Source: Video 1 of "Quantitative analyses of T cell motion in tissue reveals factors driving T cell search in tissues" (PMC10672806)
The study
The authors track T cells in three dimensions in several mouse tissues (lymph node, small intestinal villi, and lung under two inflammatory conditions) and compare measures of their motion, such as speed, turning angle, directionality, confinement and volume patrolled.

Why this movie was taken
It is the representative example of the lymph node data set. Naive T cells from lymph nodes and spleen of Ubiquitin-GFP mice were transferred into naive C57Bl/6 recipients without infection, and explanted lymph nodes were imaged by two-photon microscopy. Green is GFP in the transferred T cells; recipient cells and tissue structures are not labelled. Single panel with a grid; a small inset at top right, not explained in the paper, appears to be an overview of the field. The printed clock runs from 0:00:00 to 0:18:54.9; about 40 distinct frames, so probably about 29 s apart (not stated). Scale bar 20 µm.

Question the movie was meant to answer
How do naive T cells move within the lymph node in the absence of infection, in terms of speed, direction, turning and pausing?

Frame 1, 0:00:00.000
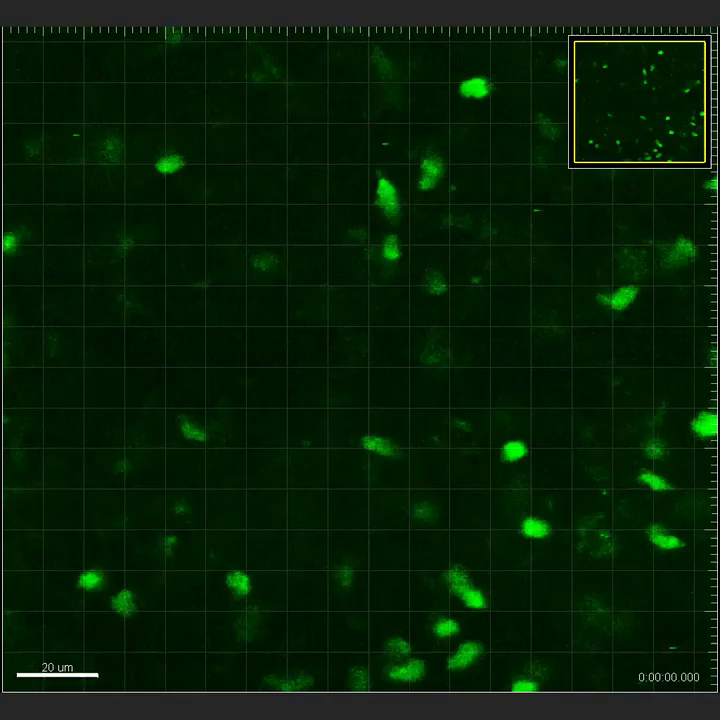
Naive T cells are searching the lymph node for antigen, and with no infection they should have little reason to make long stops. Nearly all the bright signal is GFP in the transferred T cells. One dim, speckled patch at lower right, about 12 µm across with no T cell outline, is probably autofluorescent host tissue, perhaps a macrophage. The dark space between the cells is tissue packed with unlabelled host lymphocytes, dendritic cells and stromal fibres. In other work, naive T cells crawl through the T cell zone in amoeboid fashion at roughly 10-15 µm/min, with actin pushing the front and myosin contracting the rear. CCL19 and CCL21 acting on CCR7 keep them motile, and the fibroblastic reticular network offers both a scaffold and dendritic cells to scan. The experiment asks how speed, turning and pausing combine into a search pattern.

At this instant the T cells are scattered singly, with a looser group near the lower edge. Some are compact and about 6-8 µm across, while others are stretched to 10 µm or more, a shape that suggests front-rear polarity and crawling. The long axes point in different directions, so there is no obvious common heading. Rounded cells may be pausing, turning or moving along the viewing axis. Dim cells probably lie away from the best-imaged depth or express less GFP. One still frame cannot establish movement or which end leads.

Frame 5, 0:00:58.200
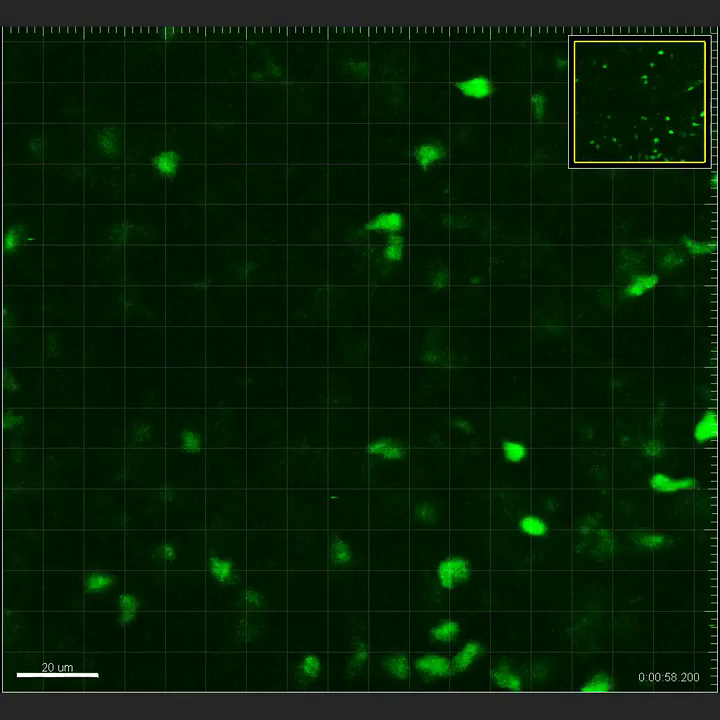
The naive T cells are crawling independently, and their behaviour already differs: some advance while others barely move. One cell near the right edge travels about 6 µm in 58 s, and one at lower left covers about 5 µm in a different direction. Two compact bright cells in the lower right stay put, so tissue drift cannot explain the movement. These speeds fall below the 10-15 µm/min cited earlier, but they are rough and miss motion in depth.

Shape changes in under a minute. In the upper centre, one cell crawls about 6 µm toward a nearly stationary neighbour, then swings its long axis almost 90 degrees. It has probably reoriented its front, perhaps around that cell or along unseen stroma. Lower down, an elongated cell (or two overlapping ones) draws into a rounded body, as rear contraction would produce. The uppermost bright cell grows a pointed extension without travelling, so a stalled cell can remain active. One minute cannot separate brief pauses from lasting arrest.

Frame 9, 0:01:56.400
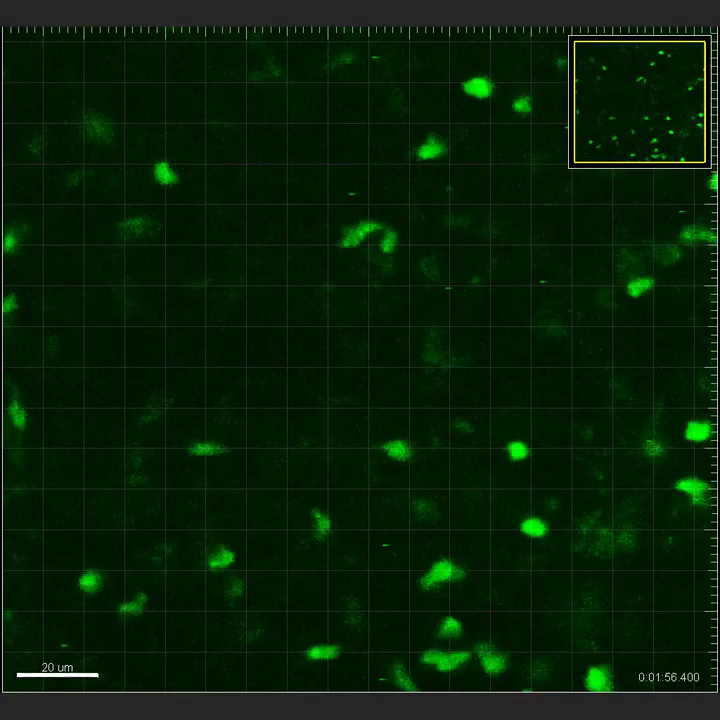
The T cells now show the mechanics of a crawling step. Near the right edge, a bright cell had its bulk at one end and a thin process at the other. Within about 30 s the bulk lies where the process pointed and a thin tail trails behind, so that process was probably the leading edge; the tail is then drawn in. The nucleus probably squeezed forward through a narrow gap, with myosin pushing from the rear, though GFP does not mark it.

In the upper centre, the reoriented cell arches away from its neighbour and advances about 7 µm while that neighbour hardly shifts, so the earlier turn became a new heading, with no lasting pairing. A dimmer cell in the lower centre covers about 8-9 µm, near the low end of published speeds.

The two compact bright cells remain parked after nearly two minutes, and the uppermost cell withdraws its point without travelling, so a protrusion alone does not commit a cell to move.

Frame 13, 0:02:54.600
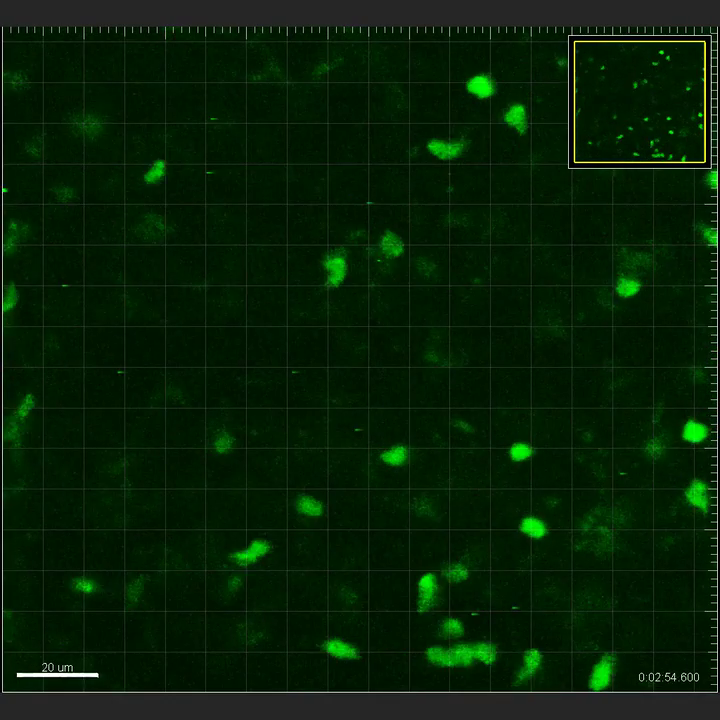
One naive T cell now shows sustained directional crawling: the cell that turned in the upper centre advances another 11 µm or so in 58 s, within the published speed range. It bends slightly but keeps its heading, so its polarity has outlasted the turn. Its neighbour shifts by less than 1 µm, further evidence against a stable pairing.

Elsewhere, a cell left of centre in the lower field stretches and moves about 8 µm, while another covers about 5 µm and brightens, probably rising into the better-imaged depth. Others fade, so some travel in depth is probably being missed.

In the lower centre, what looked like one elongated cell separates into a bright cell that crawls away and a dimmer one that stays. Any earlier rounding there may have been changing overlap instead of rear contraction. Likewise, two cells now merged near the lower edge may be touching or merely overlapping.

The two compact cells have stayed parked for nearly three minutes; whether they are engaged, constrained or unhealthy is unresolved.

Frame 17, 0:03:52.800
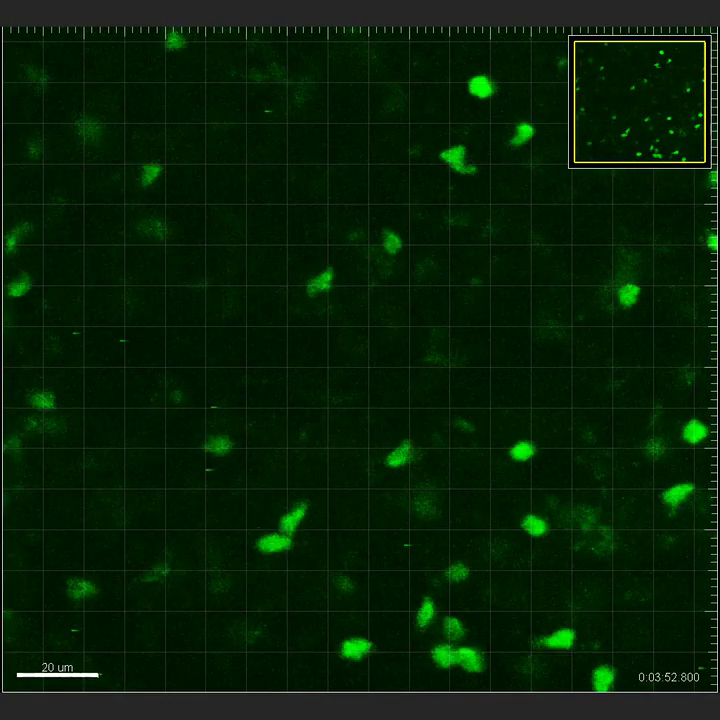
Naive T cells are alternating fast and slow phases, so speed belongs to a moment as much as to a cell. The upper-centre cell that had advanced about 11 µm in the previous minute now covers only 4-5 µm, although it keeps moving away from its neighbour. Near the lower right edge of the field, another cell covers about 10 µm while swinging from steep to nearly level, so turning need not require a stop.

A cell near the lower edge briefly forks at its front, then fills out and moves about 4 µm the same way. It was probably running two competing protrusions or flowing around an unseen obstacle.

Left of centre, two cells converge by 5-6 µm each until they touch or overlap. A shared stromal path could explain this, but so could chance.

The two compact cells, like the uppermost bright one, remain parked. Nearly four minutes makes a brief pause less likely for the compact pair, but the cause is still unknown.

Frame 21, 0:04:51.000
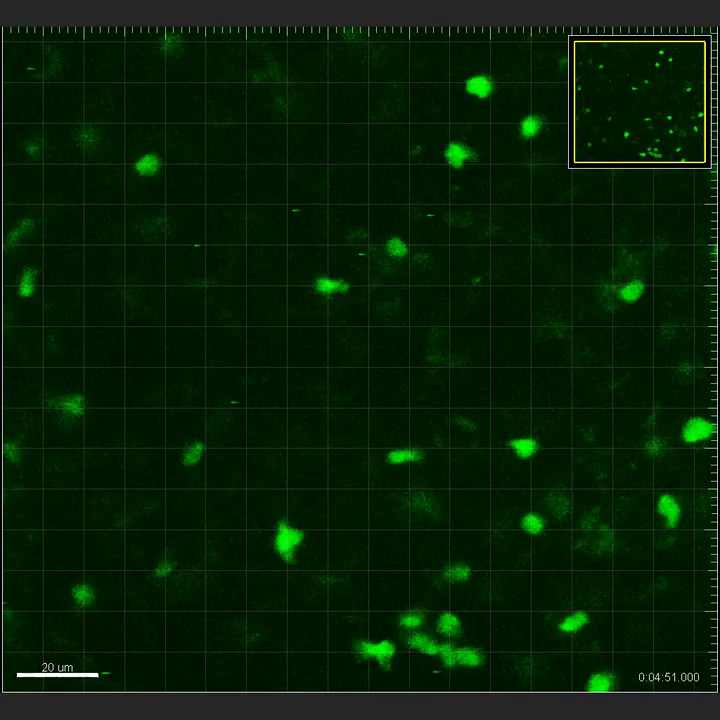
The naive T cells keep crawling without a shared heading, in extend-and-retract steps. Left of centre, two dim cells travel about 7 µm in roughly opposite directions, each toward the other's side but still some 30 µm apart. Each is stretched halfway through the interval and shorter by the end, as expected when actin extends the front before myosin gathers the rear. Opposite headings within a few cell lengths argue against one strong chemokine gradient steering both.

Reorientation can outpace travel. The bright cell near the right edge curls into a C and swings its long axis from nearly level to steep while shifting only 4-5 µm, and two central cells rotate with 3 µm or less of displacement.

The converged pair remains merged after another minute. At the lower edge, one lobe of the merged group extends about 7 µm outward, while the nearby cell approaches about 5 µm with a forked front. Contact and overlap remain indistinguishable.

The compact pair stays parked, but its upper member now puts out a short point, making a dead cell less likely.

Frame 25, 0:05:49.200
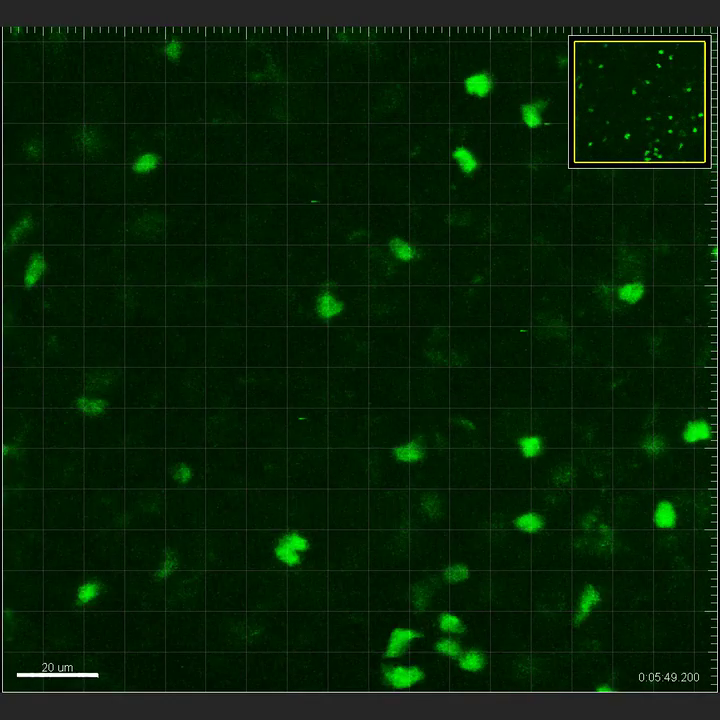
The naive T cells are meeting and parting without engaging each other. At the lower edge, the forked cell and one lobe of the merged group join briefly into a C, then separate about 30 s later. Each moved roughly 6-10 µm, though which is which is uncertain. The remaining lobes resolve into two bodies, so the earlier "two merged cells" were probably three. A nearby cell moves about 6 µm away and dims, probably going deeper. Such short contacts fit crowded traffic on shared routes.

Turning remains costly for some cells: a central cell swings nearly 90 degrees while elongated, then rounds up after a net 5 µm. The right-edge cell uncurls and shifts only 1-2 µm, but a lower-right cell steepens while covering about 6 µm.

The converged pair left of centre stays together, now with a cleft. Both members of the compact pair reshape. Over nearly six minutes the upper has crept about 4 µm in all and the lower about 2 µm, favouring live but arrested or confined cells.

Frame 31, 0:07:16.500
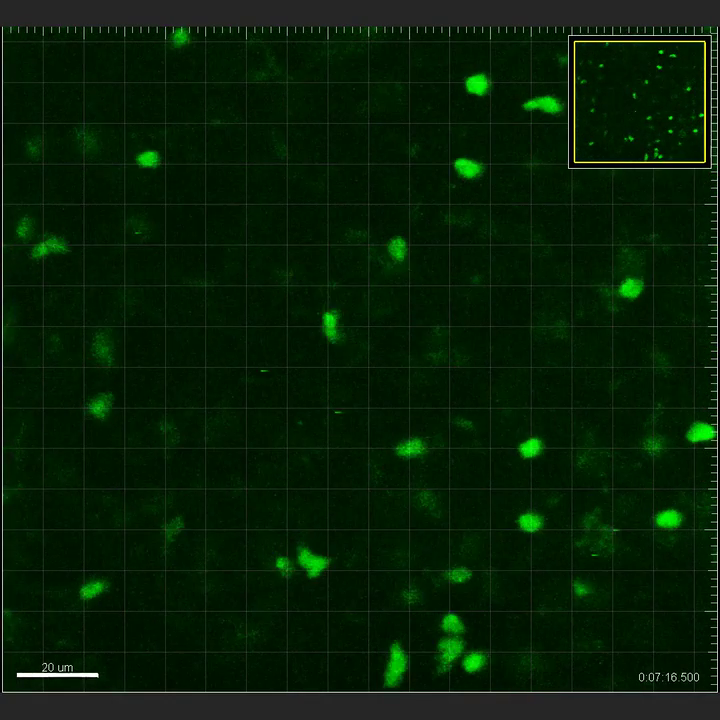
The naive T cells keep dissolving their encounters. The converged pair left of centre splits after roughly three minutes: the cleft widens, then a smaller, dimming body remains beside a bent one that shifts about 6 µm. Such a limited contact, or overlap, fits passing traffic and offers no sign of stable engagement.

At the lower edge, one T cell crawls about 11 µm in 87 s, roughly 8 µm/min, until it touches or overlaps a nearly stationary cell. Its former neighbour elongates and moves about 5 µm toward the space it left.

The upper-right cell stretches into two lobes joined by a waist, then becomes one body with a tapered rear. It probably squeezed through a gap and gathered its tail.

Two dim cells at lower left move about 10 µm on similar headings, perhaps sharing a route, though chance is possible. Nearby cells barely shift, arguing against general drift. The compact pair remains parked beyond seven minutes, reinforcing arrest or confinement.

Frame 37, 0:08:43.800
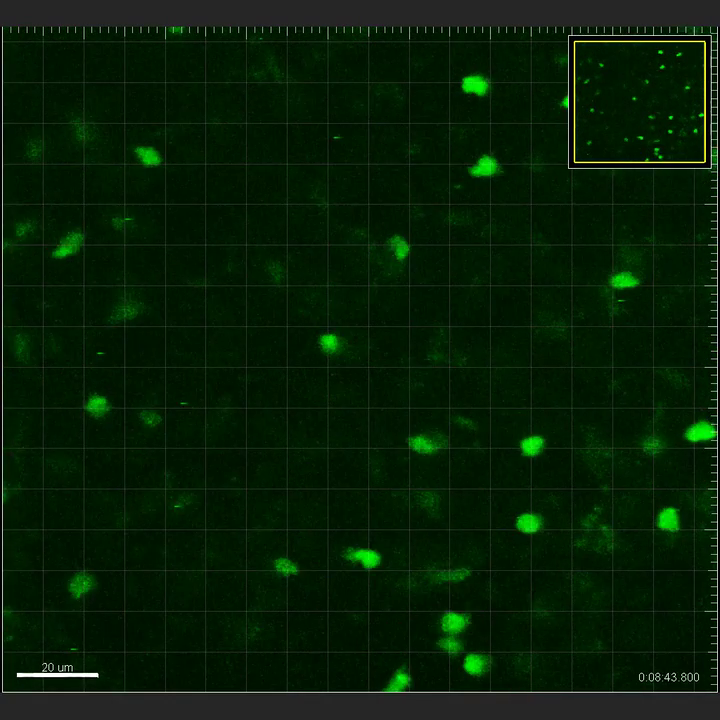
One naive T cell separates the two halves of the crawling cycle clearly: the front advances first and the rear catches up later. It is the bent cell left from the converged pair. Over about a minute its leading end advances roughly 12 µm while the rear trails, stretching the cell to about 15 µm. In the next 29 s the front nearly stalls and the rear comes in by about 6 µm, leaving a bulky front and a short tail. This fits actin-driven extension followed by myosin-powered retraction, perhaps through a tight gap. Net travel is about 12 µm, or 8-9 µm/min, while the former partner barely moves, so their contact did not hold the crawling cell.

The central cell swings from steep to level, then rounds after only about 4 µm, again trading progress for reorientation. One member of the lower-edge cluster dims, as does a nearby cell, probably because they are moving in depth. The compact pair remains parked close to nine minutes.

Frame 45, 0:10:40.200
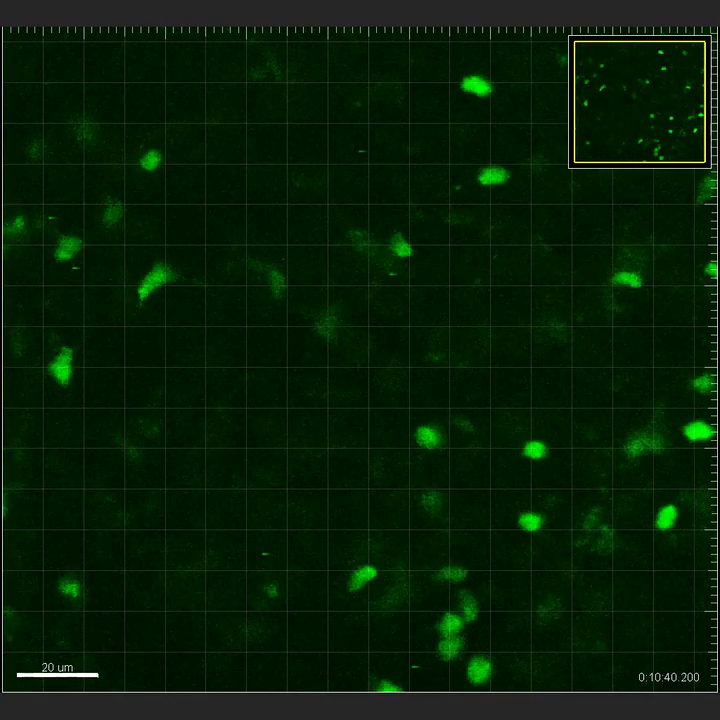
One naive T cell shows that a turn need not cost speed. The left-hand cell elongates and curves its heading through roughly 50 degrees, covering about 13 µm in 116 s at a fairly even 6-8 µm/min. Its front probably steers gradually, without polarity collapsing and restarting.

The bent cell that had just crawled 12 µm does the opposite: it draws in its tail, swings its long axis and moves only about 5 µm. Its former partner shifts about 7 µm and fades.

Above them, a dim cell barely moves for a minute, then brightens, sends out a faint process and shifts its bulk that way, leaving a tapered tail. It travels about 10 µm overall, probably while rising into the imaged depth. A rounded central cell instead stretches and dims, probably leaving that depth, so rounding did not mean lasting arrest.

The compact pair stays parked beyond ten minutes.

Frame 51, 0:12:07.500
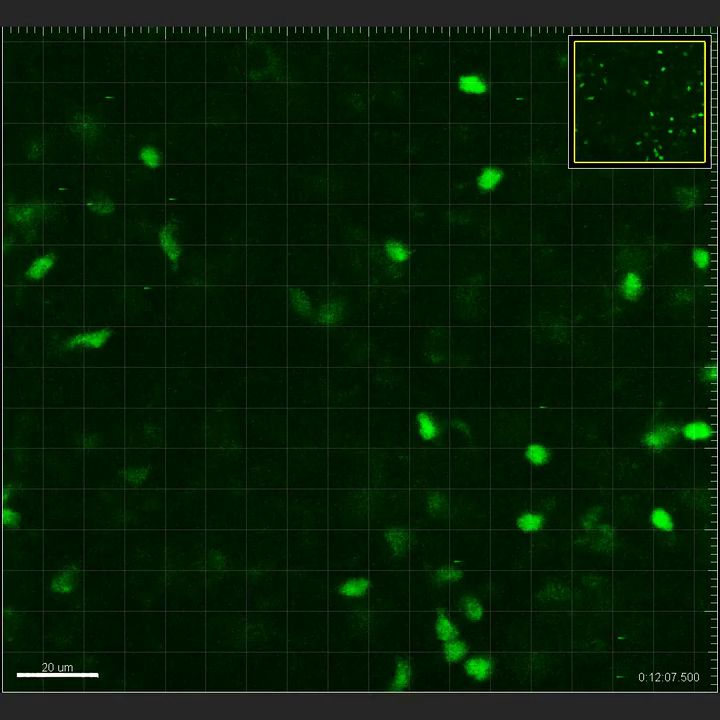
Three neighbouring naive T cells on the left keep crawling, and two show that turning slows a cell without stopping it. The upper of the two swings its front through a wide curve, its thin tail still trailing toward the old path. It covers about 4 µm in the first 29 s, a little under 3 µm as it pivots, then 4-5 µm again. The lower one pauses more clearly, covering only about 2 µm in the same step: its bulk hangs back while a narrow process points the new way, then the body moves about 5 µm into that process and leaves a thin tail. The new front is probably set before myosin pulls the rear along. This qualifies the earlier cheap turn: the cost can be brief and vanish in averages.

The third cell extends a front, then gathers into a compact body about 8 µm away. The three average roughly 5-7 µm/min on diverging headings, again arguing against a shared attractant.

Nearby, a dim cell moves about 8 µm to meet or overlap a stationary one. The compact pair remains parked past twelve minutes.

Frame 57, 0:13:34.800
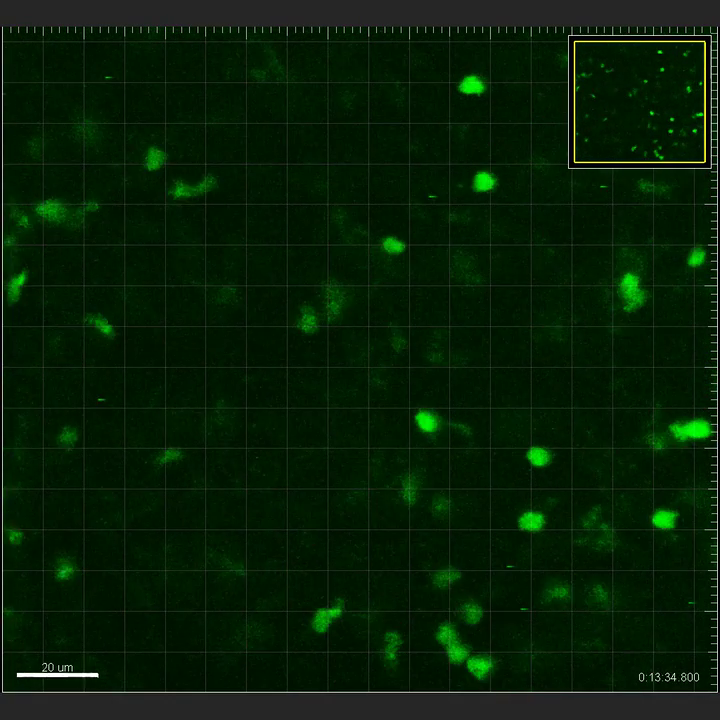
The naive T cell that slowed while turning in the last interval now makes another large turn at full speed, so even within one cell a turn does not always carry that cost. This upper-left cell covers 5-6 µm in each 29 s step, about 11 µm/min and within published speeds. Midway, its front bends to a new heading while a thin tail still marks the old one; the body then stretches through the bend. Its polarity probably never collapsed.

Its neighbour below does the reverse: it gathers its tail, rounds up after about 3 µm and nearly stalls, then stretches along a different axis, probably rebuilding its front.

At the lower edge, another cell stretches first, then carries its bulk about 10 µm and drags a knobbed tail.

On the right, two dim cells approach nearly stationary bright ones until they touch or overlap; depth leaves this open. The compact pair remains parked beyond thirteen minutes.

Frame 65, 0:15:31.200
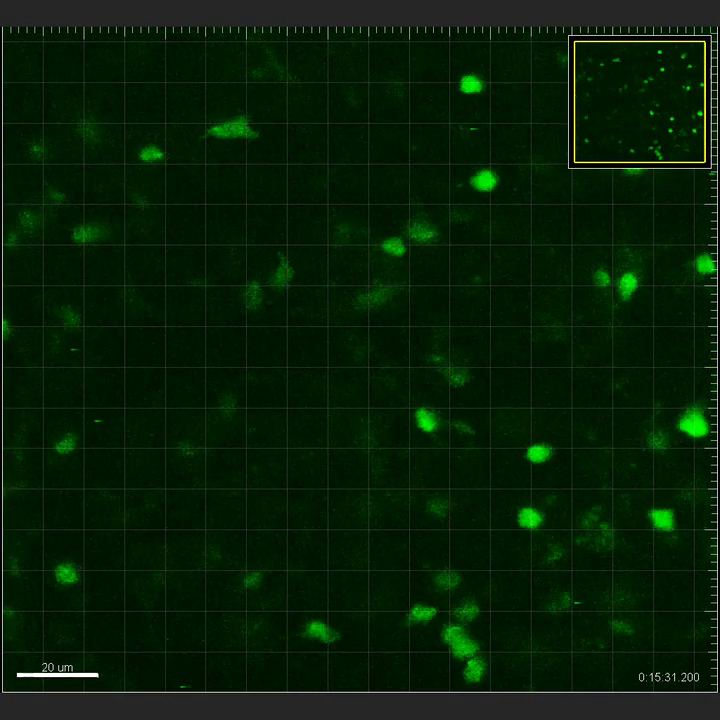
The same upper-left naive T cell keeps crawling through repeated turns, again showing that steering need not cost speed. It swings from nearly level to steep in the first 29 s, passes a nearly stationary neighbour, then curves back toward level. It covers 4.5-6 µm in every step, about 10-11 µm/min, and ends some 18 µm away. Its front was probably redirected while the rear kept contracting.

Encounters remain short. Left of centre, a cell crawls about 6 µm toward a dimmer one approaching from the opposite side; they touch or overlap, then resolve into two bodies about 8-9 µm apart, though which is which is uncertain. On the right, a dim cell shifts from below to beside its bright partner and separates, so that contact was passing too.

In the lower centre, another cell stretches, then gathers itself about 11 µm onward. The compact pair remains parked beyond fifteen minutes, so free crawling and prolonged arrest or confinement coexist here.

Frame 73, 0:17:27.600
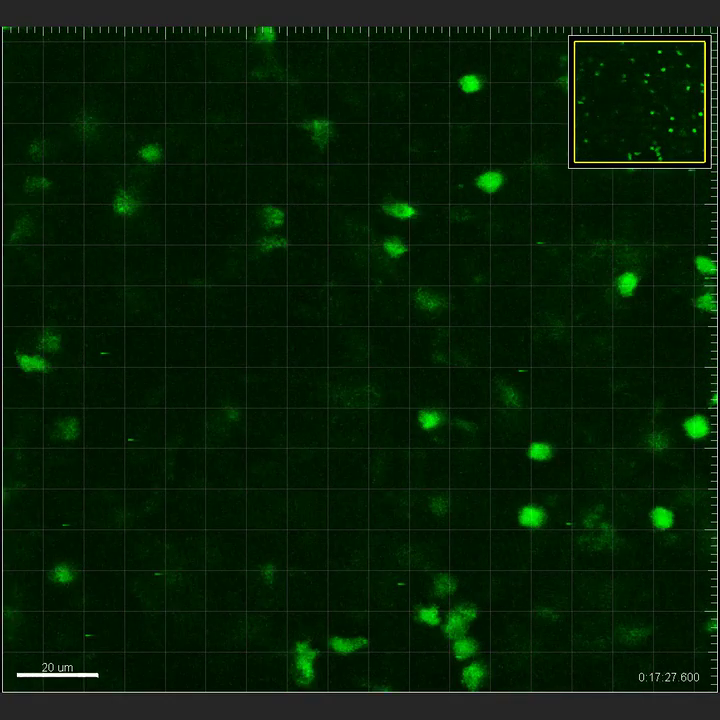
Two naive T cells now appear to share a route. The dim pair left of centre, which met and separated last interval, crawls the same way, one behind the other. Each covers about 13-14 µm in 116 s (roughly 7 µm/min), staying about 7-10 µm apart. They probably follow one stromal strand or gap, though chance remains possible. Their earlier encounter may therefore have been more than simple passing.

Fast crawling gives way to slowing without an obvious encounter with another labelled cell. The upper-left cell advances 5-8 µm per step while stretched, then only about 3 µm as it shortens, turns and dims, probably partly moving in depth. Its total is still about 21 µm. A cell below it similarly rounds up after about 12 µm.

In the upper centre, a dim cell stretches past its stationary neighbour, brightens and turns about 5 µm beyond their former contact. A cell at the right edge peels away from a parked one. The compact pair remains parked beyond seventeen minutes.

